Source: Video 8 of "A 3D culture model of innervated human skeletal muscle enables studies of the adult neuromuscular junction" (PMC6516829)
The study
The authors grow human muscle progenitors with motor neurons derived from human pluripotent stem cells, in flat (2D) dishes or in 3D gels, and compare muscle fibres, acetylcholine receptors and nerve-muscle connections.

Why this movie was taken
It tests a 2D co-culture after two weeks. The muscle cells carry the calcium sensor GCaMP6 (green, brighter when calcium rises); the sensor was put into the muscle cells, not the neurons. Epifluorescence time-lapse, single panel; the methods give 4X magnification and 12 frames per second for GCaMP6 recordings, but playback speed is not stated and there is no clock or scale bar. Printed labels name the treatment. By the caption: L-glutamate (50 µM, used to stimulate motor neurons) on day 14; then on day 15 Waglerin-1 (blocks the epsilon subunit of the acetylcholine receptor) before glutamate again, followed by acetylcholine (acts directly on muscle receptors; the label says 100 µM, the caption 10 µM). The white dashed circle very probably marks the motor neuron cluster, as in the matching figure.

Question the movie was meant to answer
Does muscle fibre calcium change under each treatment, and if so, in which fibres and where relative to the circle?

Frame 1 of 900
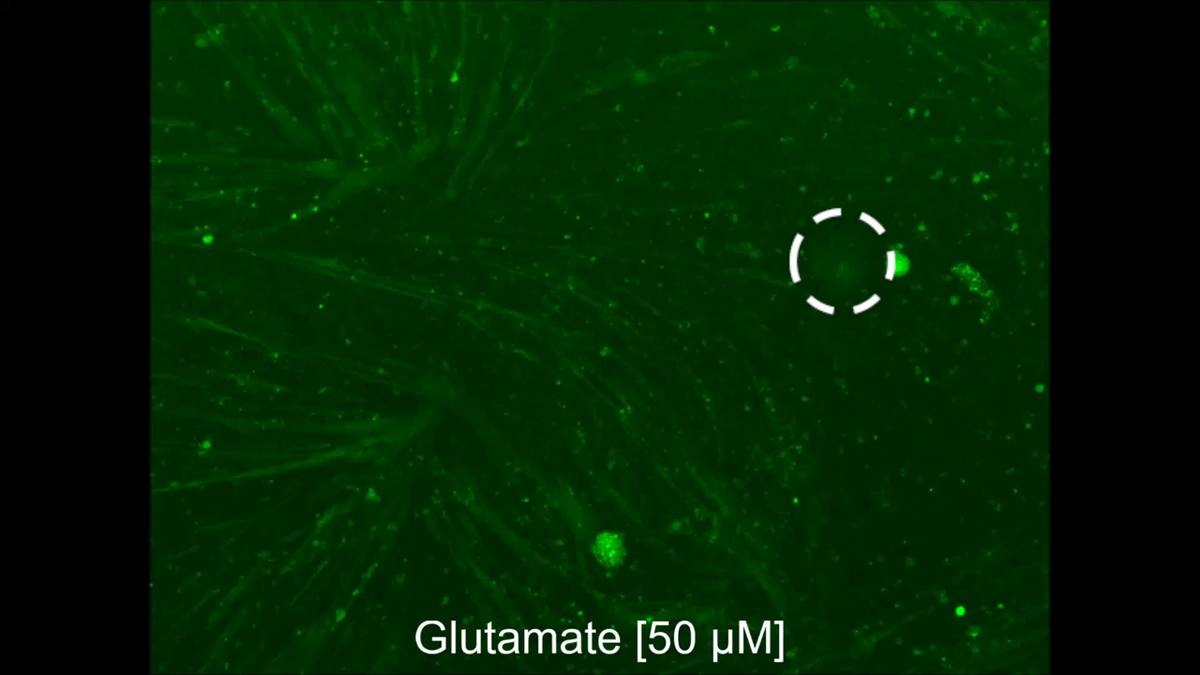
This dish is a two-week nerve-muscle circuit: human myotubes, fused from muscle progenitors, share the surface with a cluster of stem-cell-derived motor neurons, very probably at the dashed circle. Glutamate should depolarise the neurons, whose axon terminals would release acetylcholine onto receptors on the fibres. In skeletal muscle generally, opening those receptors triggers an action potential and calcium release from the sarcoplasmic reticulum, which drives contraction. Only the muscle carries GCaMP6, so neurons and axons are not reported here, and a fibre that brightens after glutamate would imply transmission from nerve to muscle. The later Waglerin-1 step asks whether that transmission depends on receptors containing the epsilon subunit, the adult form, and direct acetylcholine then tests whether the muscle can still respond.

At present the fibres look quiet. Long, thin myotubes show only faint GCaMP6 signal, consistent with low resting calcium; they gather in fan-like bundles well away from the circle, while few are discernible beside it, perhaps because resting fibres are so dim. The brightest objects are rounded bodies and specks, probably dying cells and debris rather than active fibres. The glutamate label is already on, but one frame cannot show whether the drug has reached the cells.

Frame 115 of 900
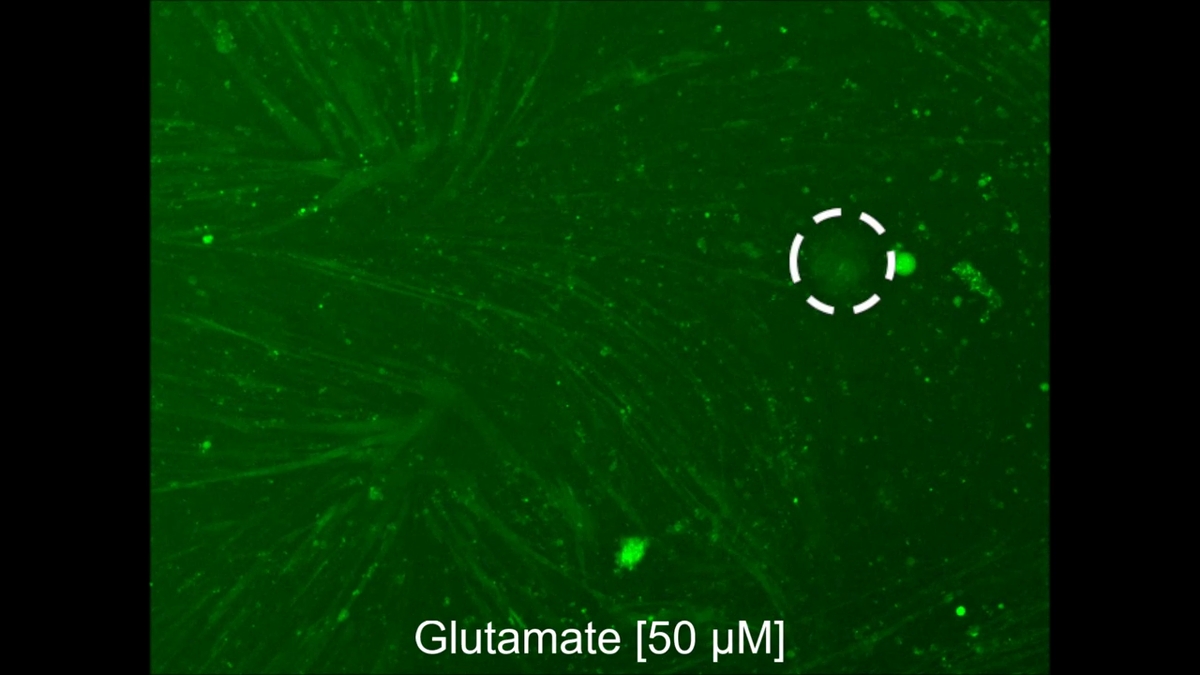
The muscle shows no clear response yet: no myotube, near the neuron cluster or in the distant fans, flares above its neighbours or visibly shortens. The left side of the culture does brighten from before the middle of the interval, but gradually and as a broad haze that also fills the spaces between fibres. GCaMP6 sits inside muscle cells, so calcium release should light up individual fibres along their length; this haze is more likely stray light or a change in the bath than muscle activity. The glow inside the circle then rises by about 40%, roughly twice as much as the fibre-poor background beyond it. The rise is slow and has no fibre shape, so focus or scattered light in a thick cluster is the likeliest cause; it cannot be read as neuronal firing, because the neurons carry no sensor.

The liquid over the cells has probably just been disturbed, perhaps by adding glutamate. Just before the haze appears, the large granular clump blurs, then shifts and turns, while the fibres stay anchored, which supports its being loose debris. If glutamate is now arriving, it has not yet driven detectable nerve-to-muscle transmission.

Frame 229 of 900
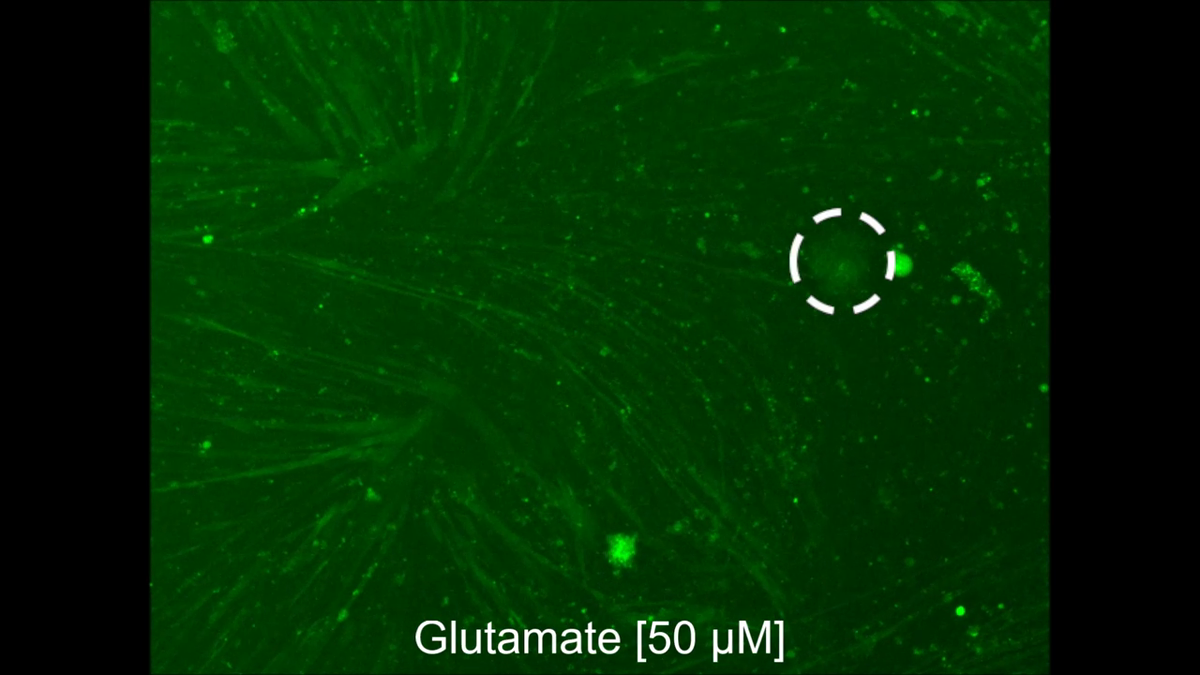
The muscle stays at rest: no myotube, in the fans or along the fibres that sweep toward the neuron cluster, brightens along its length or visibly shortens. Fibre signal stays flat throughout the interval, with neither a sustained rise nor a brief fibre-shaped flash, so resting calcium seems to hold steady. The earlier haze has not sharpened into individual fibres and slowly fades, which supports reading it as background rather than muscle activity. The loose clump only drifts slowly, so the fluid has probably calmed.

This silence does not yet show that nerve-muscle contacts are absent. Glutamate may not have reached the neurons despite the label, the neurons may not be firing, or too little acetylcholine may be released to bring fibres to threshold. The neurons carry no sensor, so these possibilities look alike here; the later direct acetylcholine step can only test whether the muscle itself is able to respond.

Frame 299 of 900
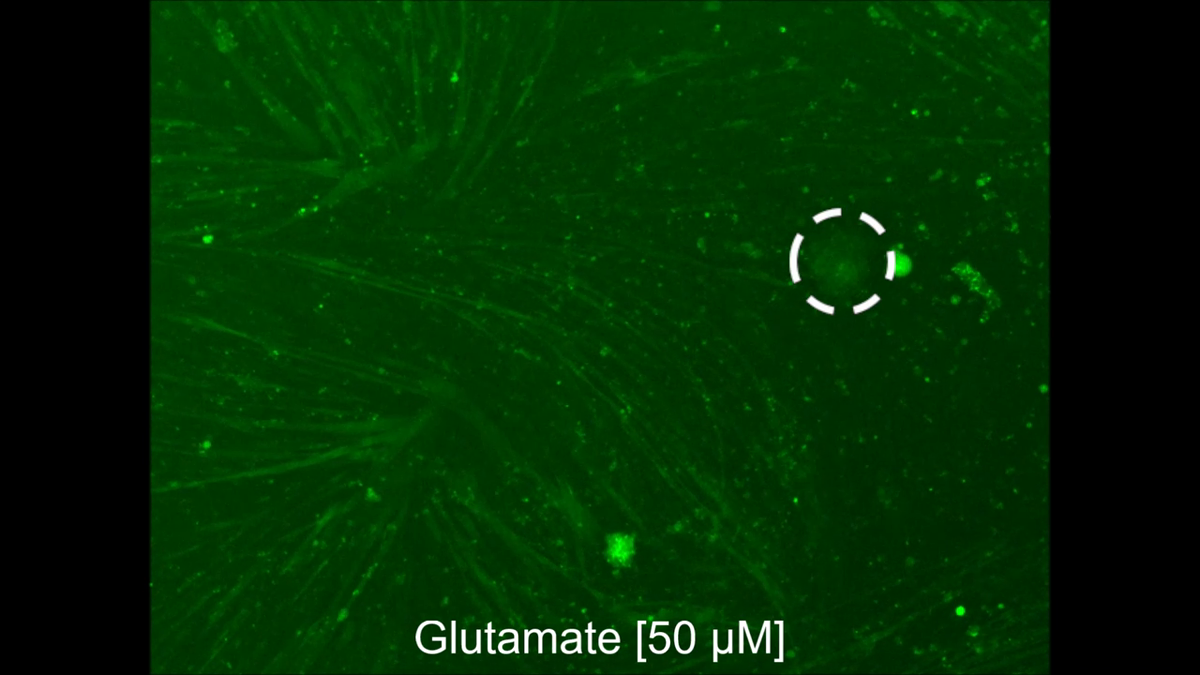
The muscle fibres remain at rest under glutamate. Neither the fans nor the fibres sweeping toward the neuron cluster show a GCaMP6 rise above the small flicker between moments, and none shortens. The fibres nearest the circle, where the shortest axons would be expected to make contact, are as quiet as the distant ones, so there is still no sign of nerve-driven calcium release.

The continued silence makes slow mixing of the drug a less likely explanation, though without a clock it cannot be excluded. Immature receptors alone would not explain it: in developing muscle generally, the fetal form, with a gamma subunit in place of epsilon, also opens to acetylcholine and can excite the fibre. Weak neuronal firing, too few working contacts or poorly excitable muscle remain possible. If no response to glutamate appears before Waglerin-1, silence under that blocker would say little about epsilon receptors, because there would be no transmission to block.

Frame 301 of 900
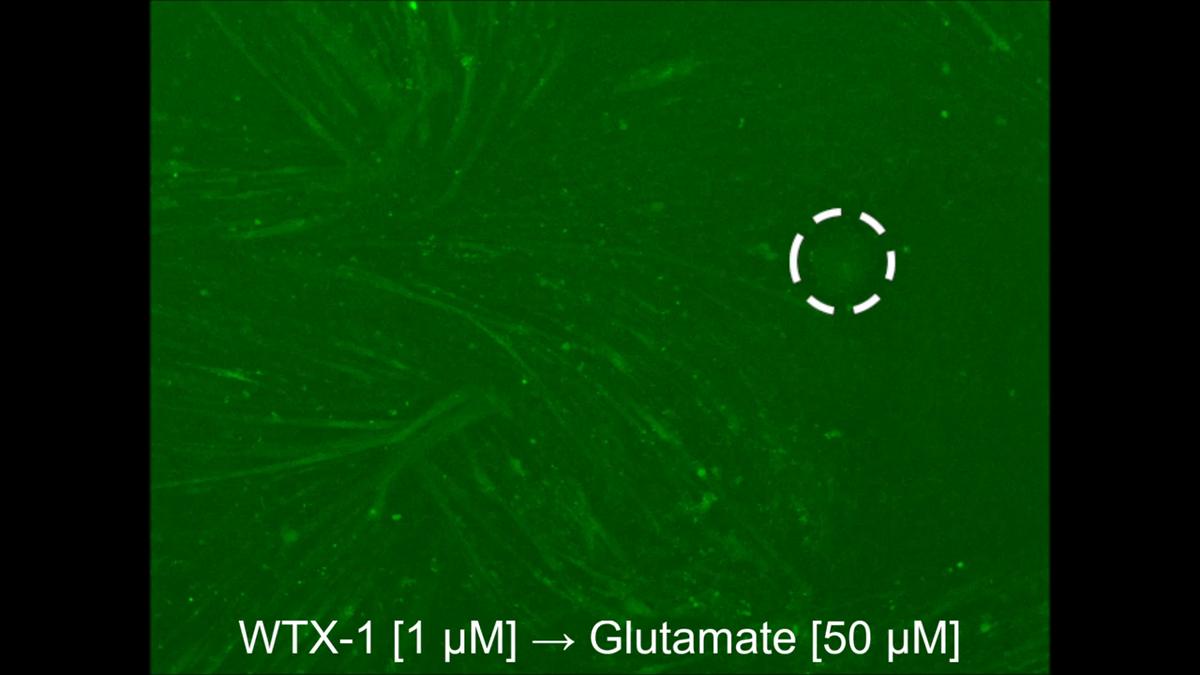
The record jumps here to the next day: this is the day 15 culture, now labelled as given Waglerin-1 before a second dose of glutamate. The abrupt change in appearance is therefore a cut between recordings, not a muscle response. The two fan-like bundles and the fibres sweeping toward the neuron cluster mark it as the same region. The muscle sheet has been remodelled, however: the point where the lower fan converges now sits roughly half a circle-width nearer the cluster, and strands at the upper fan's hub are rearranged, perhaps because fibres pulled or partly detached overnight. The large clump and the round body beside the circle have gone, which fits loose debris washed away during handling.

The brighter background extends into fibre-free areas, so it says nothing about calcium, and fibre brightness cannot be compared across the two days. No myotube stands out as a strong flare at this new starting point.

Waglerin-1 should occupy acetylcholine receptors containing epsilon while sparing the fetal gamma form. Because no glutamate response was detected on day 14, continued silence here would not demonstrate a block.

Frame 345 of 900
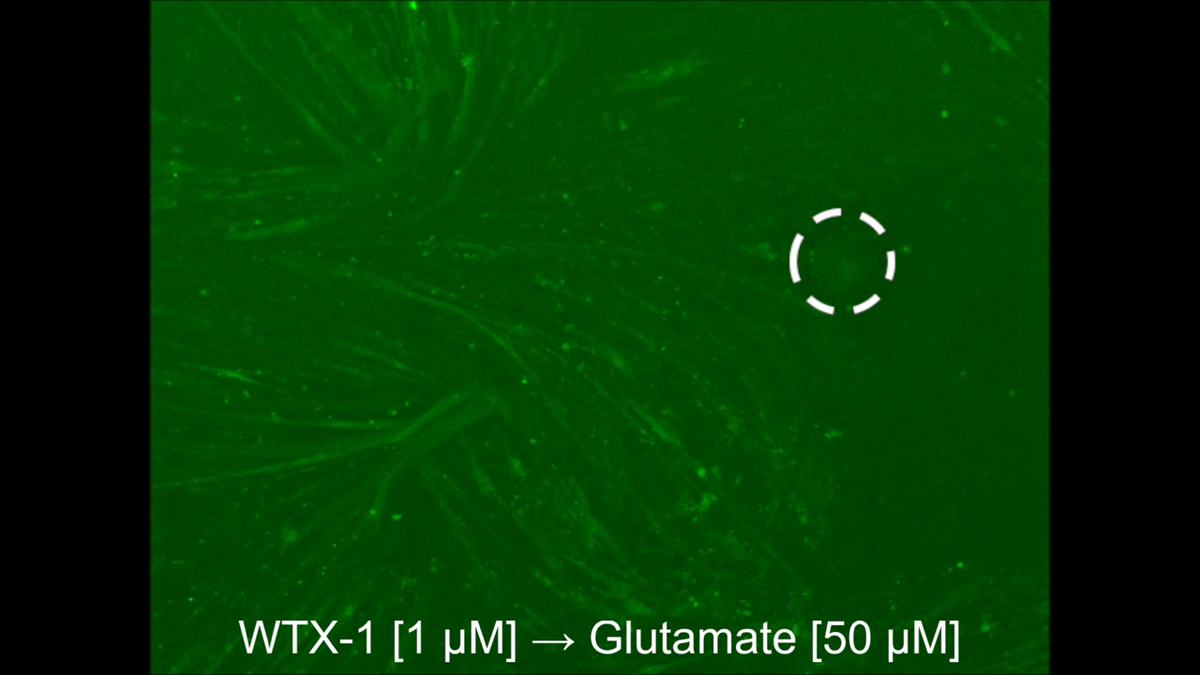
The muscle stays at rest in Waglerin-1: no myotube, in the fans, along the sweeping fibres or next to the neuron cluster, brightens along its length or shortens. The fibres look slightly crisper only because the background fades a little, including in the fibre-free area beyond the circle, so this is not a rise in calcium. The faint glow in the circle holds steady and, with no sensor in the neurons, says nothing about their firing.

The steady signal suggests that Waglerin-1 is not itself driving sustained calcium release, as expected of an antagonist that occupies the receptor without opening it. It also shows no obvious spontaneous twitching at the moments sampled. Whether glutamate has already reached the neurons is unknown, so this stretch may be only a baseline. The quiet could reflect blocked epsilon receptors, absent transmission or neurons not yet stimulated; nothing here separates them.

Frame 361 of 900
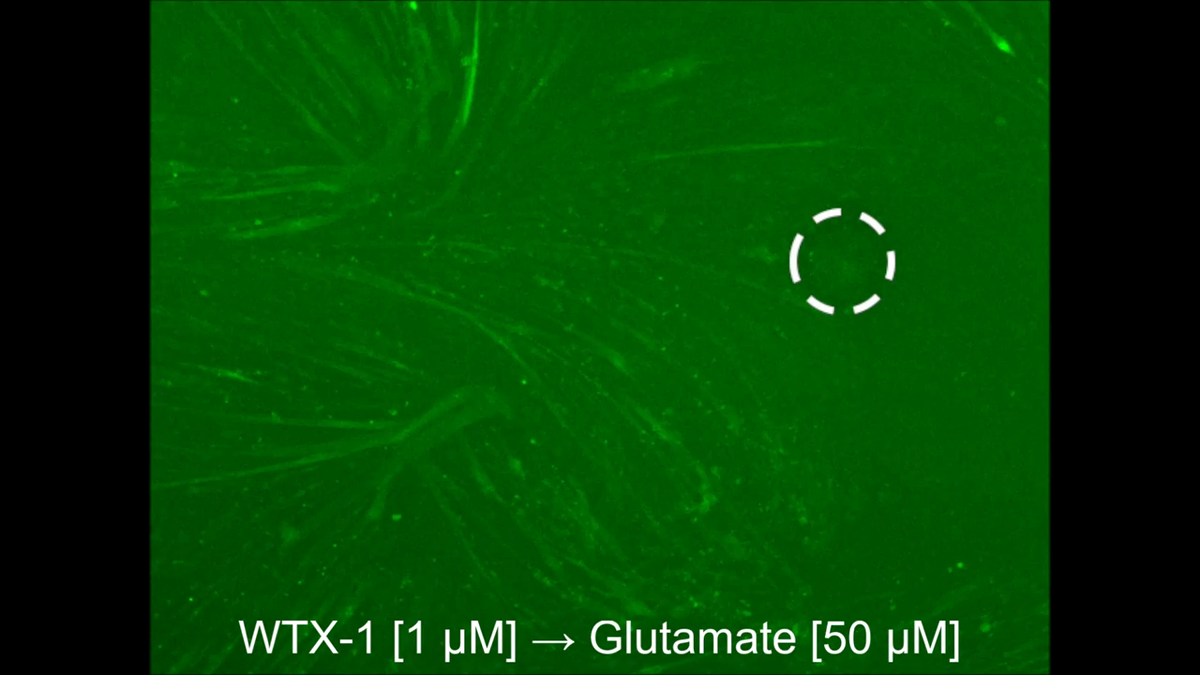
A few individual myotubes now raise their calcium in the presence of Waglerin-1, the first fibre-specific responses in the movie, and they do so one after another. GCaMP6 flares first in the strand at the far upper-right corner, which peaks within about four frames and has already lost around a third of its rise by the end. One edge of the upper fan follows and is still climbing. A long fibre above the neuron cluster emerges from near invisibility and levels off, and a strand running into the upper fan's hub begins to brighten. The lower fan hardly changes.

The background steps up everywhere just as the first strand flares, and a glare then sweeps in from near that corner, so fluid was probably being added at this moment. The order may therefore partly follow how the drug spread. Glutamate-driven acetylcholine release acting through gamma-containing receptors could explain the response, since Waglerin-1 spares these. Mechanical disturbance, spontaneous activity, incomplete block, or glutamate acting on the muscle itself, whose cultured human cells can carry glutamate receptors (PMC12739552), also remain possible. Responders lie both near and far from the circle, so proximity alone does not select them. With no comparable response seen on day 14, neural origin is unproven.

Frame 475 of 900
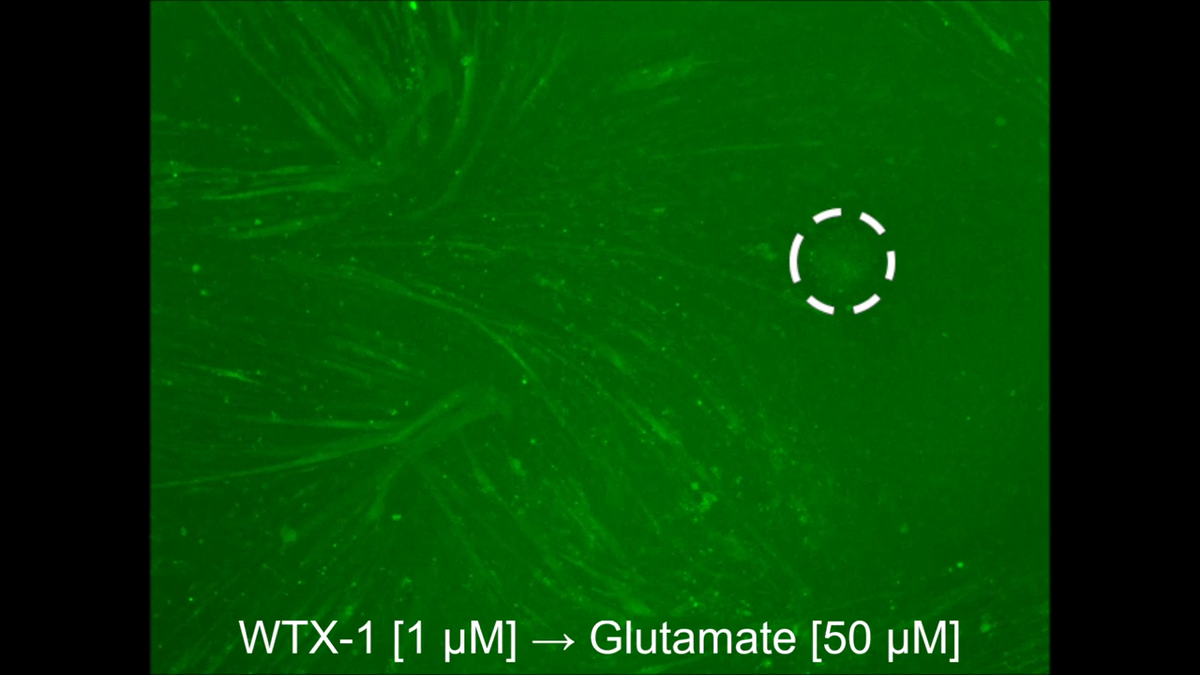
The calcium response under Waglerin-1 proves transient and staggered. The strand in the far upper-right corner returns to rest within about 30 frames, while the edge of the upper fan and the long fibre above the neuron cluster decline more slowly. Meanwhile the strand running into the upper fan's hub keeps brightening, peaks about a quarter of the way through the interval, and then fades over many more frames. A few short stretches of other upper-fan strands brighten weakly around the same time. Background rises and glare sweeps across early on, so some loss of contrast is optical, but strands rising while others fall point to real, fibre-by-fibre calcium release. The lower fan and most sweeping fibres never flare.

The decay probably reflects calcium pumping back into the sarcoplasmic reticulum as the drive wanes, through receptor desensitisation, acetylcholine breakdown or less neuronal firing. The very different durations suggest that each fibre received its own drive or cleared calcium at its own pace. Sparse, unsynchronised responders would suit patchy innervation through gamma-containing receptors, but spontaneous or disturbance-evoked release still fits.

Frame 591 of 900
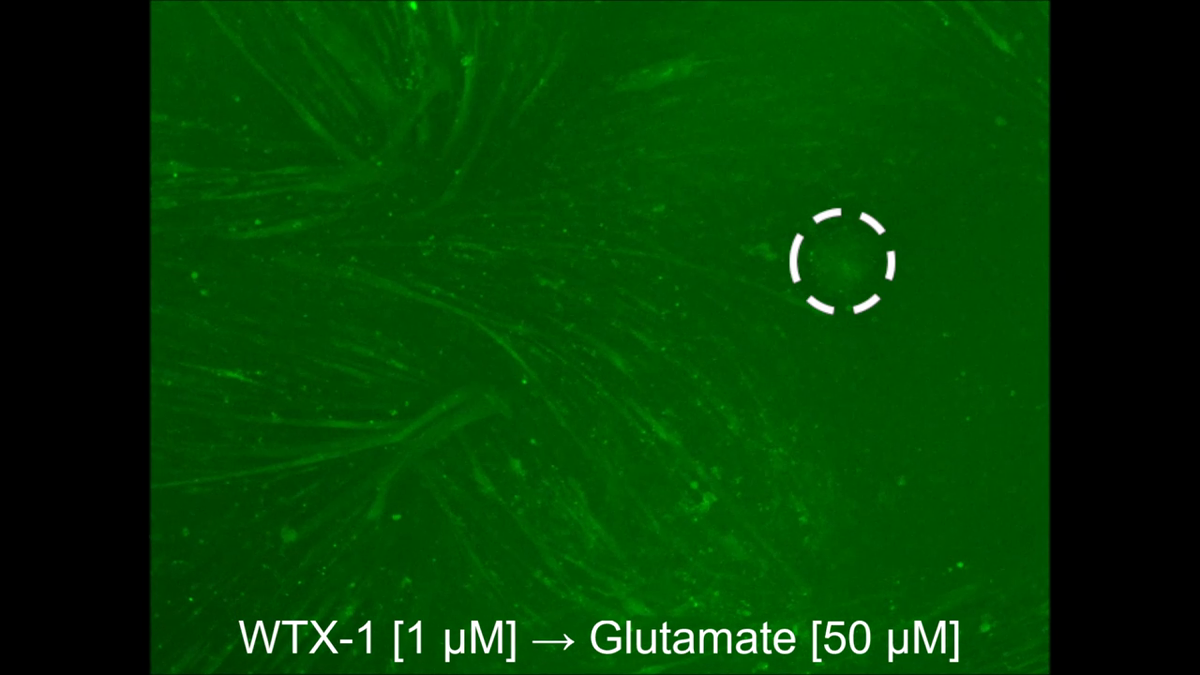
The muscle nearly completes its return to rest: the fibres that had responded under Waglerin-1 lose most of their remaining calcium signal and no new myotube fires. The long fibre above the neuron cluster fades almost back to invisibility, and the upper-fan strand running toward its hub, the last to peak, keeps less than a fifth of its greatest rise. The corner strand and the fan edge had already reached, or nearly reached, rest. Background also declines across fibre-free areas, but the late fibres lose contrast against it, so part of the fall is probably real calcium clearance, mostly by pumps returning it to the sarcoplasmic reticulum. The lower fan and sweeping fibres only follow the background.

Nothing indicates that glutamate was washed out, so a single response without recurrence suggests that the drive waned, perhaps through glutamate- or acetylcholine-receptor desensitisation or transmitter depletion. A one-off disturbance during drug addition would look the same. The quiet muscle now offers a baseline for acetylcholine, which can show whether the many silent fibres are excitable.

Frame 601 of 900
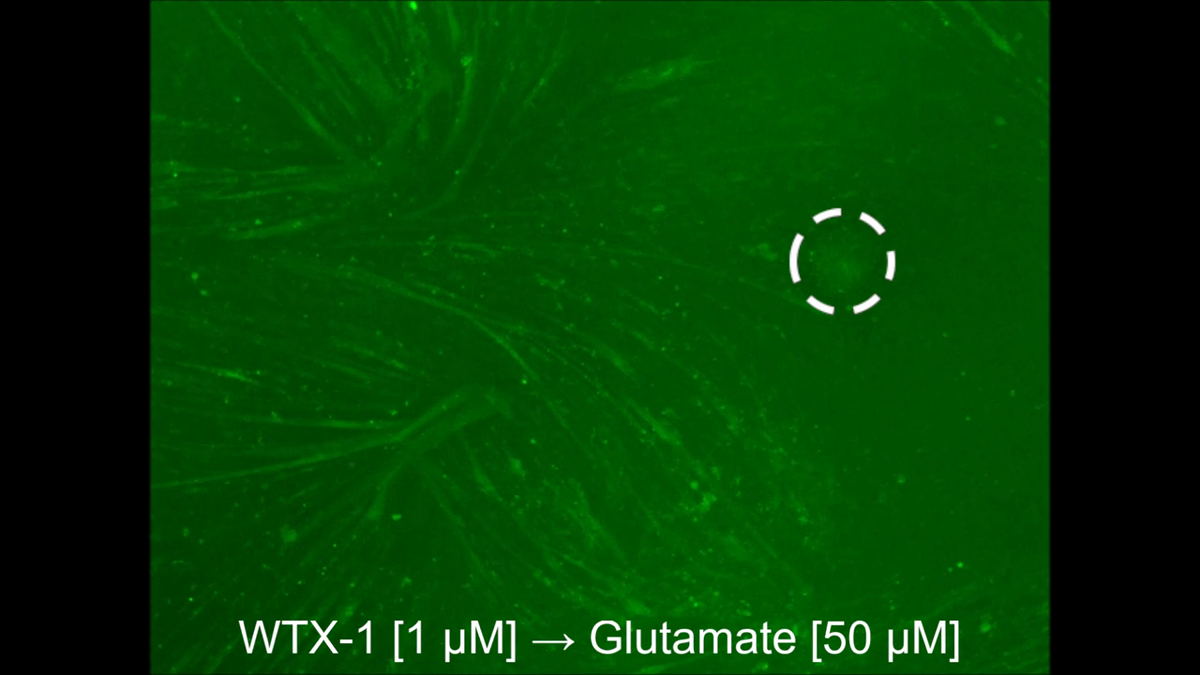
The muscle stays at rest under Waglerin-1 and glutamate. No myotube in either fan, along the sweeping fibres or beside the neuron cluster brightens along its length or shortens, and the fibres that responded earlier do not fire again. Some upper-fan strands look marginally crisper, but the background fades slightly at the same time, so this is not a calcium rise. With only a short span covered, this merely confirms the quiet state.

The label still names glutamate, so this is the last baseline before acetylcholine. If Waglerin-1 is still present then, a response would probably run largely through gamma-containing receptors. The block may be incomplete, however, since rodents are reported to be more susceptible to waglerin than humans (PMC10537322). A fibre that answers acetylcholine after staying silent now would be excitable muscle lacking effective nerve drive.

